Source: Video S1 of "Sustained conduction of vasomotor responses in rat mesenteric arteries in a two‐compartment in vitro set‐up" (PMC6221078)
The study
The authors cannulate and pressurise small mesenteric arteries from male Wistar rats in a pressure myograph whose bath is divided halfway along the vessel by a septum. The artery passes through a pinhole in a thin latex layer, so each side can be superfused separately. They test how vessel segments respond to vasoactive agents on one or both sides.

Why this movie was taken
It is part of the checks of vessel viability and cell-to-cell communication in the set-up. If the match is right, the artery was stimulated with 10⁻⁶ mol/L noradrenaline to provoke vasomotion (rhythmic diameter oscillations). Transmitted-light greyscale, no fluorescent marker, one panel, vessel lying horizontally and viewed on both sides of the septum. Such videos were recorded with a 2.5× objective at 7 frames per second; no clock is printed. Scale bar 100 µm.

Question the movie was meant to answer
How does the vessel diameter behave over time on each side of the septum, and how do the two sides compare?

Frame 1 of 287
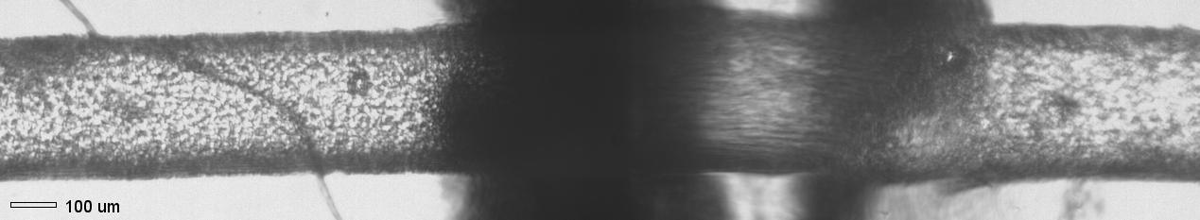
This resistance-sized artery is held under pressure and probably already carries considerable tone. Its walls are smooth and nearly parallel on both sides of the septum, but the dark bands are thick, about 40-60 µm each across an outer width of roughly 300 µm. Those bands are the wall seen side-on, where circumferentially wrapped smooth muscle sets the diameter; endothelium lines the lumen and adventitia covers the outside. The septum's shadow hides the middle segment, but the artery runs through it as one continuous tube, so only the bath is divided.

In rat mesenteric arteries generally, noradrenaline acts on α1-adrenoceptors, releasing calcium from smooth-muscle stores and depolarising the membrane. Vasomotion arises when cells' calcium oscillations become synchronised, largely by current through gap junctions, with the endothelium modulating the rhythm. The experiment asks whether both sides oscillate, and whether in step, which would suggest that cells still communicate through the pinhole. If both baths contain noradrenaline, each side could also oscillate independently.

Neither side shows a local constriction. The right segment is about 30 µm wider, which could reflect natural taper, mounting or a difference in tone. One frame cannot tell steady tone from one phase of a cycle, and the thick wall does not prove that noradrenaline caused the tone.

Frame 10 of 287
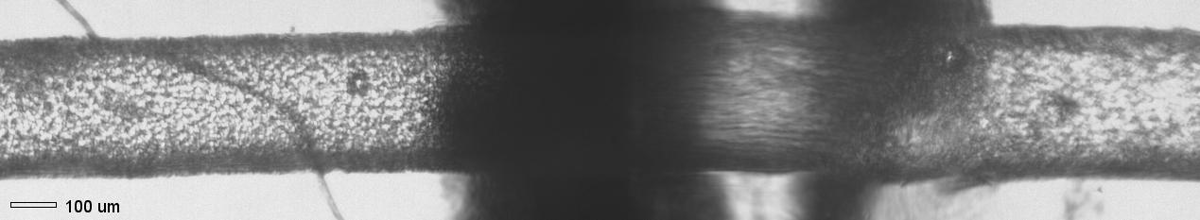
The artery is contracting. In about 1.3 s (if the recording runs at 7 frames per second) its outer diameter falls by roughly 8 µm on the left of the septum and 6 µm on the right, 2-3% of its width. Opposite walls move inward together while the texture between them stays level, so the muscle ring is shortening rather than the vessel sliding sideways. The narrowing is spread along each visible segment, with no local ring of constriction.

The smooth muscle is therefore gaining force on luminal pressure, probably because calcium has risen across many cells at once and activated myosin light-chain kinase. The change is smooth, as expected of slow cross-bridge cycling. In rat mesenteric arteries stimulated through α1-adrenoceptors, vasomotion usually runs at about 0.05-0.2 Hz [PMC7418934], so this window would cover only a fraction of a cycle. One narrowing cannot yet distinguish the start of a rhythm from a single constriction or a fall in pressure, and no turning point is available for comparing the sides.

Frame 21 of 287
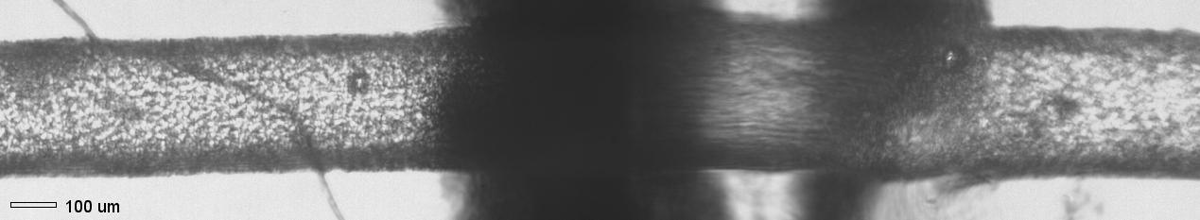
The artery keeps contracting and then slows toward its narrowest calibre. Over about 1.6 s at the assumed frame rate, both sides lose another 6 µm or so, mostly early in the interval. Since the record began, the left segment has narrowed by about 14 µm and the right by about 12 µm, some 4%. The side-on wall stays evenly banded, with no local bunching.

Activated cross-bridges have probably brought muscle force back into balance with the luminal pressure. The slowing may come from calcium already falling while phosphorylated myosin still holds tension, or simply from the ring reaching a new balance. The left segment has almost stopped by the end while the right is still creeping inward, a first hint that the sides need not turn at the same moment. A relaxation must follow before this can be called vasomotion, and a pressure fall remains possible.

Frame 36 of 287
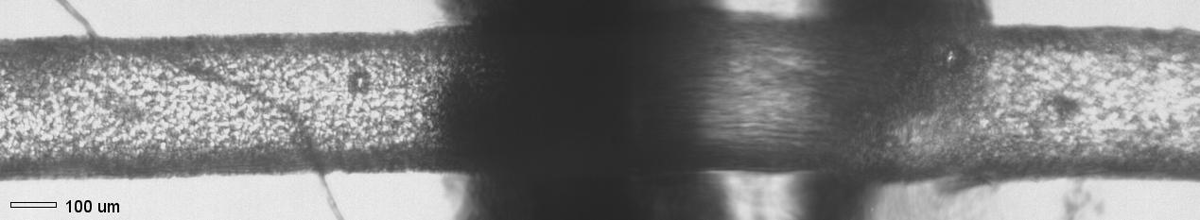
The artery turns from contraction to relaxation. Its narrowest point comes near frame 22 on the left and about 0.3 s later on the right; by the end, the outer diameter has grown again by about 8 µm on the left and 5-6 µm on the right. Both walls of each segment move outward, slowly at first and then faster.

Falling cytosolic calcium, as cells repolarise and pump it back into stores, would probably let myosin be dephosphorylated, so luminal pressure stretches the muscle ring. The preceding narrowing and this widening form most of one cycle and favour vasomotion over a lasting constriction.

The right segment trails at this turn. A small delay could mean a signal passing through the pinhole, two oscillators with their own timing, or a difference in local tone or drug exposure. One turning point cannot choose between them.

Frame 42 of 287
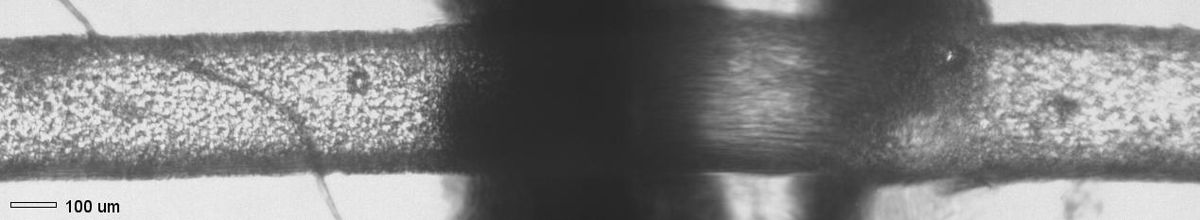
The artery is relaxing at close to full speed. In just under 1 s at the assumed frame rate, it widens by about 7 µm on the left of the septum and 8 µm on the right, some 8-10 µm/s. Beside the septum on the left, the lower wall moves outward by 2-3 µm while the texture nearer the midline stays level, which fits a wall being stretched around its circumference rather than a vessel shifting sideways.

Muscle force is probably dropping quickly as fewer cross-bridges remain attached, so luminal pressure takes up the slack. Smooth widening of both segments without a local bulge suggests that cells along each side let go nearly together. The right still runs slightly behind, because it began to relax later. Gap-junction coupling with a short delay and separate oscillations in shared noradrenaline are both possible; a return contraction is needed before calling this vasomotion.

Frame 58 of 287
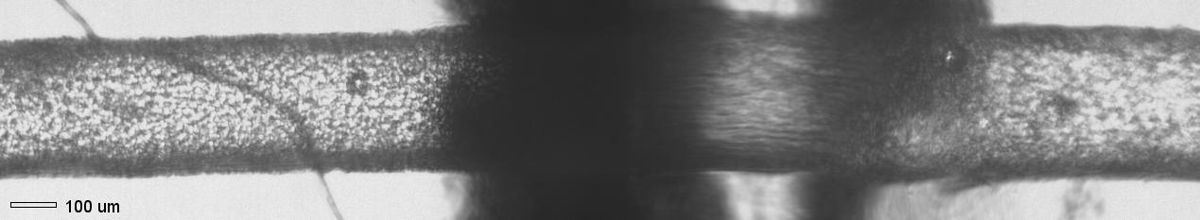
The artery reaches its widest calibre and contracts again, completing a first trough-to-peak-and-back swing. The left segment peaks near frame 45 and the right about 0.3 s later. By the end, the left has narrowed by about 11 µm from its peak and the right by about 8 µm, over 2.3 s at the assumed frame rate. The side-on wall also thickens slightly on the left, as expected when circumferential muscle shortens around a nearly constant wall volume.

Rising calcium is probably activating myosin light-chain kinase across many muscle cells, so the ring tightens against luminal pressure. From trough to peak the outer diameter had changed by about 15-17 µm, roughly 5%. This return contraction favours vasomotion over drift, although one cycle cannot establish a rhythm. The right segment has now trailed at both turns; the lag argues against a pressure change felt equally and at once by both sides, but not yet against coupling with a delay or independent cycles.

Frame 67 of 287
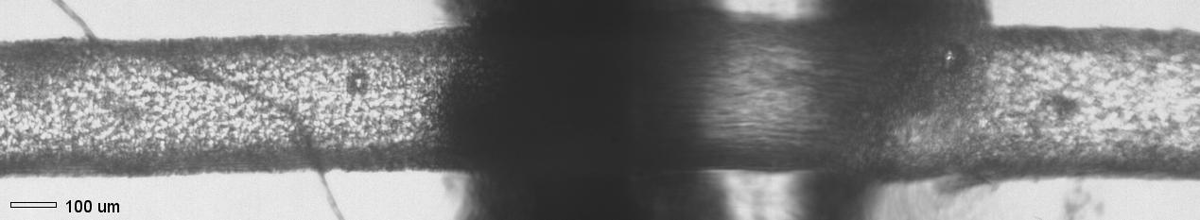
The artery keeps contracting and slows as it nears its narrowest calibre. Over about 1.3 s at the assumed frame rate, the outer diameter falls by another 5-6 µm on both sides of the septum, mostly in the first half. Fine dark lines running along the vessel become clearer in the speckled face of the left wall. They could be lengthwise folds of the internal elastic lamina and endothelium, which gather as circumferential muscle shortens, although a small focus shift as the wall moves would also sharpen them.

Calcium-driven cross-bridge cycling therefore still outweighs luminal pressure, but only just by the end. The right segment passed the middle of this contraction about a quarter of a second after the left, yet both are close to their narrowest together. Their relative timing may be shifting, which would not be expected if a single instantaneous pressure change drove both.

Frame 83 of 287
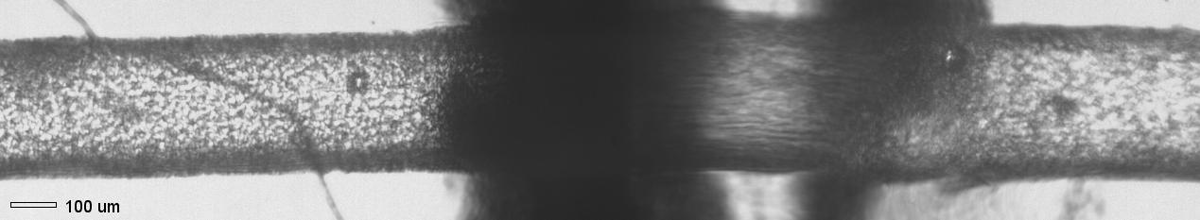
The artery stops contracting and begins to relax again. Its calibre hardly changes for about the first half of this 2.3 s interval (at the assumed frame rate), with the narrowest point near frame 69 on both sides. The outer diameter then grows by about 7 µm on each side of the septum, mostly toward the end. Close to the septum on the right, the lower wall shifts outward while the texture nearer the midline stays almost level, which fits circumferential stretch better than sideways movement of the whole vessel.

Calcium is probably falling in the muscle cells, so myosin phosphatase outweighs the kinase and luminal pressure stretches the wall again. This trough follows the first by about 6.8 s on the left and 6.5 s on the right, close to 0.15 Hz, within the 0.05-0.2 Hz usual for arterial vasomotion [PMC7418934].

The two sides now turn together within the resolution, although the right trailed at earlier turns. Rhythms of similar but not identical period would produce that change.

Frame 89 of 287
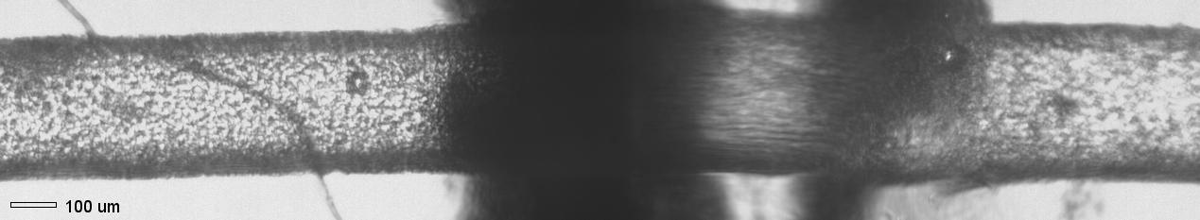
The artery is relaxing at close to its fastest. In about 0.9 s at the assumed frame rate, the outer diameter grows by 6-7 µm on both sides of the septum. Beside the septum on the left, the upper wall moves outward by about 3 µm while the texture nearer the midline stays almost in place, as expected if the tube is being stretched around its circumference.

The muscle cells are therefore yielding quickly to luminal pressure, probably because cross-bridges keep detaching after calcium has fallen. Widening is smooth along each segment, so the cells on a side seem to release nearly together rather than one region at a time.

Both sides widen together within the resolution. This short stretch alone cannot say whether coupling through the pinhole or two separate rhythms that happen to coincide now is responsible.

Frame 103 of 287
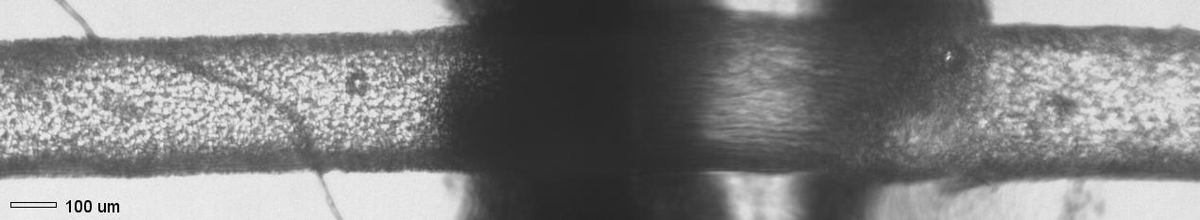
The artery stops relaxing and starts to contract again. It is widest near frame 92 on both sides of the septum, and by the end of this 2 s interval (at the assumed frame rate) its outer diameter has fallen about 9 µm from that peak. In the far right segment, the side-on wall bands encroach on the lumen from both edges while the mid-wall texture stays level, so the ring is tightening rather than the vessel shifting sideways.

Calcium is probably rising again across many muscle cells, so force overtakes luminal pressure after a short lag for myosin phosphorylation. This peak follows the previous one by about 6.7 s on the left and 6.4 s on the right. A second turn inward strengthens the case for vasomotion, with a swing near 5%.

The sides turn together here, whereas the right peaked about 0.3 s late one cycle earlier. The right segment's shorter interval has closed the gap, which fits two oscillators with slightly different periods or a weakly coupled pair.

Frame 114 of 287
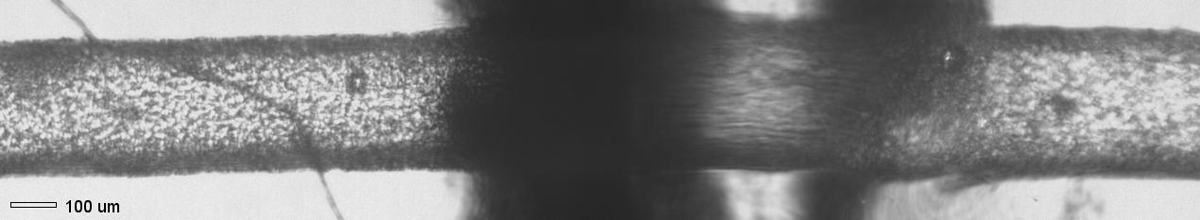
The artery keeps contracting and reaches its narrowest calibre by the end. Its outer diameter falls by about 6 µm on both sides of the septum over 1.6 s (at the assumed frame rate), quickly at first and then slowing to a stop. In the right segment a dark patch near mid-wall stays level across the vessel but slips a micrometre or two lengthwise toward the septum, so circumferential shortening is accompanied by a slight axial pull.

Calcium-activated cross-bridges probably gain on luminal pressure until the two balance. This trough comes about 6.5 s after the one near frame 69, so the rhythm continues, and no relaxation has begun.

Both segments arrive at the trough within about 0.1 s of each other. Close timing at this one turn fits coupling through the pinhole, but it also fits separate rhythms in shared noradrenaline that are passing through alignment.

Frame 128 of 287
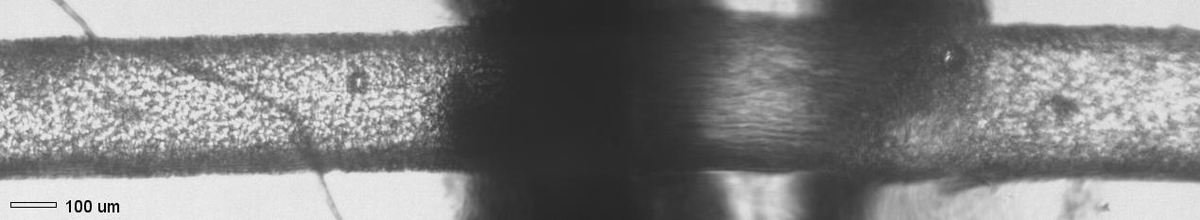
The artery turns from its narrowest calibre and relaxes, completing another cycle. It hardly changes for the first second or so of this 2 s interval (at the assumed frame rate), then widens by about 7 µm on the left of the septum and 8 µm on the right. In the left segment the upper and lower walls move in opposite directions, so the tube is widening rather than shifting sideways.

Calcium has probably fallen again across many muscle cells, letting luminal pressure stretch the wall as attached cross-bridges release. The troughs near frames 22, 69 and 114 on the left give a period of about 6.6 s, which makes random drift unlikely and supports vasomotion with a swing of about 5%.

The right segment, which trailed at the start of the record, now turns outward together with the left or a fraction of a frame ahead. That tiny lead is below what I would trust alone, but it continues the shift in relative timing seen over the earlier cycles.

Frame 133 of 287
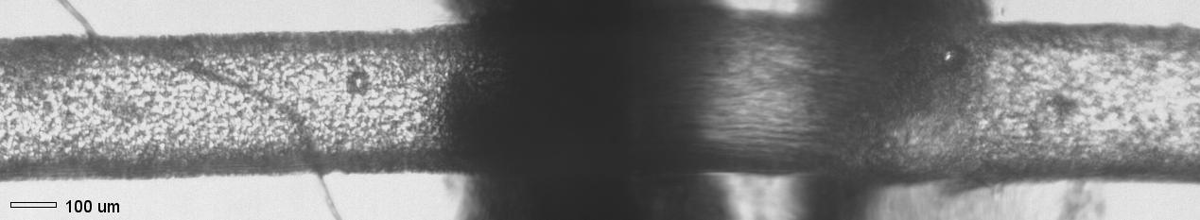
The artery is relaxing at close to its fastest. In only 0.7 s at the assumed frame rate, its outer diameter grows by about 6 µm on both sides of the septum, near 9 µm/s, and both the upper and lower walls take part. Cross-bridges are probably detaching quickly as the muscle cells clear calcium, so luminal pressure stretches the ring before the next rise in force.

The lengthwise lines in the left wall lose contrast as the artery widens. This fits shallow folds of the inner wall being smoothed out by stretch, though a shift in focus with the moving wall could do the same.

The two sides widen nearly together, with no lag I would trust over so short a stretch. The step shows that each segment's cells release in a coordinated way, but not what coordinates the two segments.

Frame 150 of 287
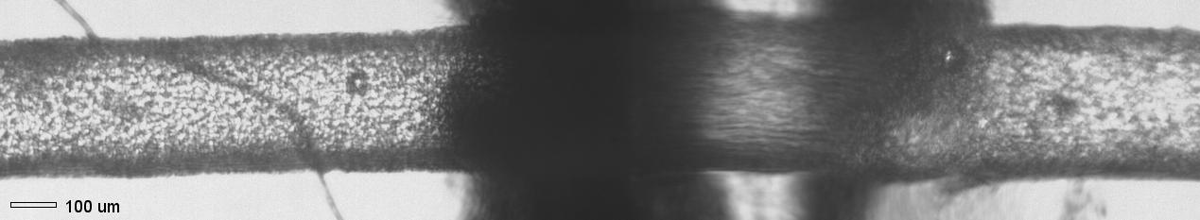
The artery passes its widest point and contracts again, opening a further cycle. It peaks near frame 137 on the right of the septum and about 0.15 s later on the left; by the end of this 2.4 s interval (at the assumed frame rate), the outer diameter has fallen by 10-11 µm from the peak. The upper and lower walls draw inward together while the dark patch near mid-wall on the right stays level, so the muscle ring is tightening rather than the vessel sliding sideways.

Calcium is probably rising again across many muscle cells, and the slow turn fits the delay between that rise and force from phosphorylated myosin. The left maxima near frames 45, 92 and 138 are spaced by about 6.6 s, matching the troughs.

The right segment now turns first, although it trailed by about 0.3 s two cycles ago. A fixed conduction delay in one direction would not reverse, so the sides probably run at slightly different rates, with coupling at most too weak to hold their phase.

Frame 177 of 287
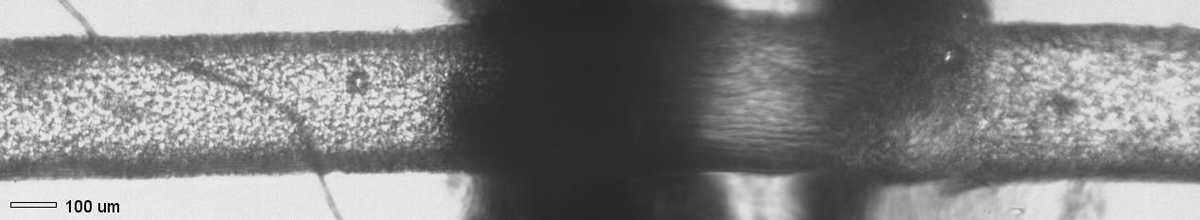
The artery completes another cycle within about 3.9 s at the assumed frame rate: it contracts a further 4-5 µm, passes its narrowest point and relaxes by 11-13 µm. The trough comes near frame 159 on the right of the septum and near frame 160 on the left, and the right stays ahead by about 0.2 s as both widen.

This trough follows the previous one by about 6.5 s, so the rhythm persists. Calcium has probably risen and fallen again across many muscle cells, with force following each change after a delay.

The lengthwise lines in the left wall are clearest while the artery is narrow and fade as it widens. They may be folds of the inner wall, though focus shifting with the wall could mimic this.

The right segment's lead has grown slightly since the last turn. This continuing shift fits two vasomotion rhythms of nearly equal period better than one pressure change driving both sides.

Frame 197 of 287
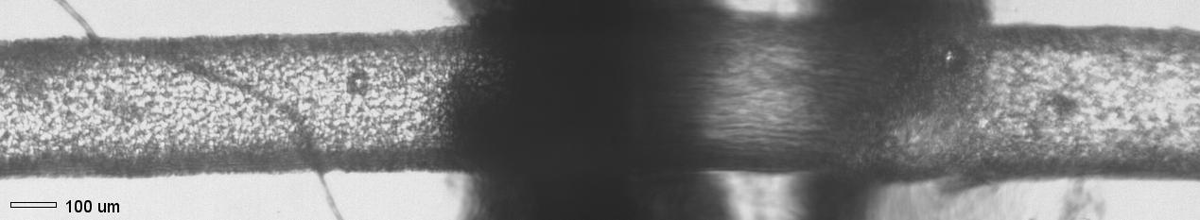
The artery finishes relaxing, turns and contracts again, keeping its rhythm. Over this 2.9 s interval (at the assumed frame rate), it widens by 2-5 µm to a peak near frame 182 on the right of the septum and near frame 183 on the left, then narrows by about 11 µm on both sides. In the right segment the lower wall's outer edge retreats toward the lumen while the dark mid-wall patch stays level, which fits the ring tightening.

This fourth peak follows the third by about 6.5 s, with no obvious loss of regularity. Such steadiness suggests that the muscle cells' calcium cycles stay synchronised within each segment, since unsynchronised cells would tend to cancel one another's force.

Synchrony within a segment does not extend perfectly between them: the right segment turns about 0.2 s ahead here, having trailed by about 0.3 s three cycles earlier. A common periodic pressure change would keep one fixed timing, so it is now a poor explanation for the rhythm.

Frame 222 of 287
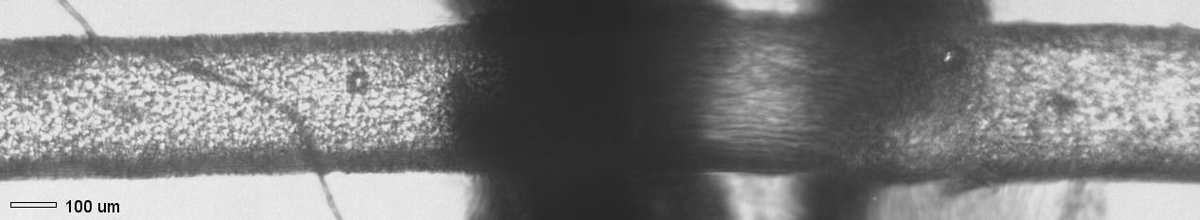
The artery completes its fifth narrowing and relaxes again. Over this 3.6 s interval (at the assumed frame rate), it draws in by another 2-4 µm, reaching a broad trough near frame 204 on the right of the septum and near frame 206 on the left, and then widens by about 10-12 µm. In the left segment the lower side-on band thins because its inner border moves further than its outer edge, as expected when a wall of nearly constant volume is stretched around a wider lumen.

Muscle force probably balances luminal pressure during the trough, then yields as calcium falls and myosin is dephosphorylated.

The trough follows the previous one by about 6.5 s, and the left segment's swing stays near 15 µm. The right segment's swing has begun to shrink, mainly because it no longer narrows as far. The right also leads the relaxation by about 0.3 s. Its growing lead and changing tone suggest that each side sets its own pace, although weak coupling through the pinhole is not excluded.

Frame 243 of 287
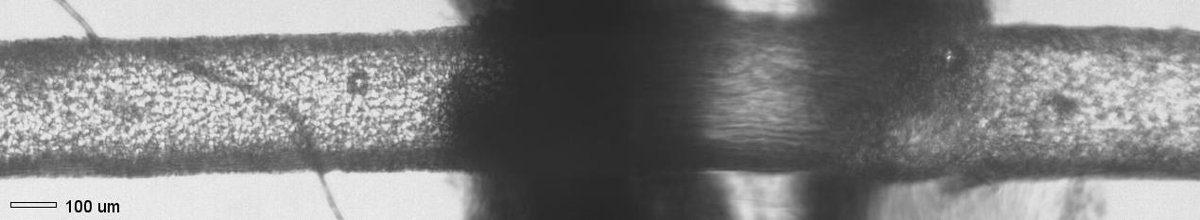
The artery finishes relaxing, passes its widest calibre and contracts again. Over this 3 s interval (at the assumed frame rate), the right segment widens about 2 µm to a peak near frame 227 and the left about 5 µm to a peak near frame 229; both then narrow by about 12 µm. Beside the septum on the left, the lower wall's outer edge and inner border both move inward while nearby speckle stays almost in place, so the ring is tightening. Short lengthwise streaks in this wall fade at the widest point and begin to return as it narrows, again fitting folds that gather when the muscle shortens.

This fifth peak follows the fourth by about 6.5 s, so calcium release and reuptake are probably repeating at a steady rate under constant stimulation, with force lagging slightly.

The right segment turns about 0.3 s before the left, so its lead has kept growing. That fits slightly different natural periods on the two sides and argues against a common pressure change; it also means that they are not tightly phase-locked.

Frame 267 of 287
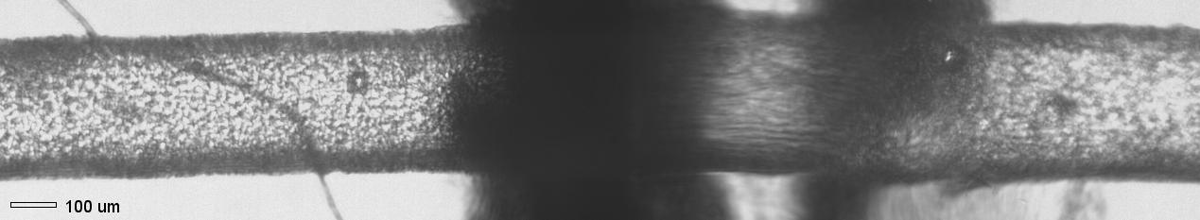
The artery completes its sixth narrowing and relaxes again. Over this 3.4 s interval (at the assumed frame rate), it draws in by 2-3 µm to a trough near frame 249 on the right of the septum and near frame 251 on the left, then widens by roughly 10-11 µm. In the right segment the upper side-on band retreats from the lumen by the end while the dark mid-wall patch stays level, so the ring is being stretched rather than the vessel sliding sideways.

Calcium has probably fallen again across the muscle cells, so myosin phosphatase lowers the force holding against luminal pressure. Six troughs give a mean period of about 6.6 s on the left but slightly less, about 6.4 s, on the right. Each oscillator is regular, yet they are not the same.

The right segment now leads the widening by up to half a second. The left segment has its own small delay: its far end turns 0.2-0.3 s before the wall beside the septum. Cells within a segment therefore stay coordinated while the two segments slip.

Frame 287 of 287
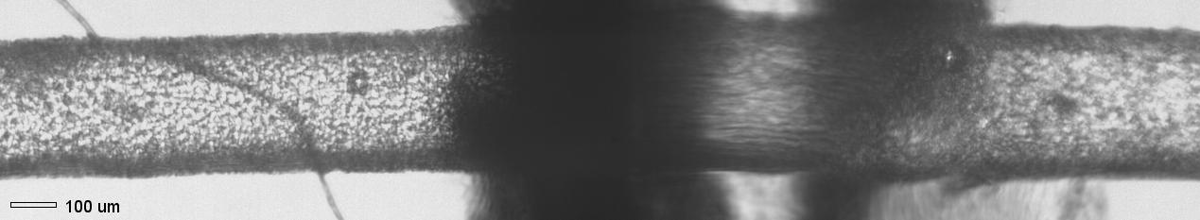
The artery finishes relaxing, passes its widest calibre and contracts again as the record ends. Over this 2.9 s interval (at the assumed frame rate), the right segment peaks near frame 272 and the left about 0.35 s later; both then narrow by about 10 µm. In the right segment, the side-on bands reach further over the lumen from both edges while the dark mid-wall patch stays level, so the ring is tightening.

Calcium is probably rising again across many muscle cells, rebuilding force against luminal pressure. Across the record, the left segment oscillates steadily by about 15 µm (5%) every 6.6 s. The right runs slightly faster, every 6.4 s, and its swing declines from about 17 to 13 µm as its mean calibre widens by about 2%.

The right therefore moves from about 0.3 s behind the left to about 0.35 s ahead. Both sides show vasomotion, but this slip argues against firm phase-locking through the pinhole and against a common periodic pressure change. Two rhythms in shared noradrenaline, separate or weakly coupled, fit best.

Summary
This artery narrowed and widened by about 5%, again and again, for about 41 s (assuming 7 frames per second). It was already contracting as the record opened. On the left of the septum, troughs followed at about 3, 10, 16, 23, 29 and 36 s and peaks at about 6.5, 13, 20, 26, 33 and 39 s. The outer diameter changed by about 15 µm in each left cycle. On the right the swing fell from about 17 to 13 µm while the mean calibre widened by about 2%. Opposite walls moved in opposite directions while mid-wall texture stayed level, so the muscle ring was tightening and yielding.

In rat mesenteric arteries, noradrenaline acts through α1-adrenoceptors to raise calcium, and gap-junction current helps synchronise the cells. Here, rising calcium probably activated myosin and tightened the ring; falling calcium let pressure restretch it. The rate, about 0.15 Hz, lies within the 0.05-0.2 Hz usual for vasomotion [PMC7418934]. Calcium, voltage and force were not measured, and no drug addition is shown, so noradrenaline as the cause rests on the background.

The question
The diameter oscillated on both sides of the septum at about nine cycles per minute, but the sides were not exactly in step. The mean period was about 6.6 s on the left and 6.4 s on the right. The right segment therefore began about 0.3 s behind the left (peaks near frames 47 and 45), matched it near frame 92, and ended about 0.35 s ahead (frames 272 and 274-275). The movie answers the descriptive question well: similar amplitude and rate, with a slow slip in phase. A common periodic pressure change or a fixed conduction delay would not give that slip. Independent rhythms in noradrenaline on both sides, or coupling through the pinhole too weak to lock them, both remain possible.

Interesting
1. The two sides slip by about a tenth of a cycle over the record. Either the current through the pinhole is too weak to entrain them, or changing tone on the right shifts its phase. I am confident of the slip and unsure of the cause. A longer record, with gap-junction blockers and with noradrenaline on one side only, would test it.

2. Within the left segment, the far end turns 0.2-0.35 s before the wall beside the septum in every cycle, an apparent speed of about 3 mm/s. Smooth-muscle calcium waves and constriction spread at about 2.5 mm/s through gap junctions in rat mesenteric arteries with potassium channels blocked [PMC6169741]. The match may be coincidence, because a gradient in local timing would look the same. Imaging calcium along the segment would distinguish them.

3. As the right segment narrows, its wall also slides lengthwise by about 4 µm toward the septum, clearly from about 14 s onward. Uneven axial tension could explain this, perhaps because the septum or cannula holds one end. Confidence in the movement is good and in the cause low; tracking wall marks along the whole vessel would test it.

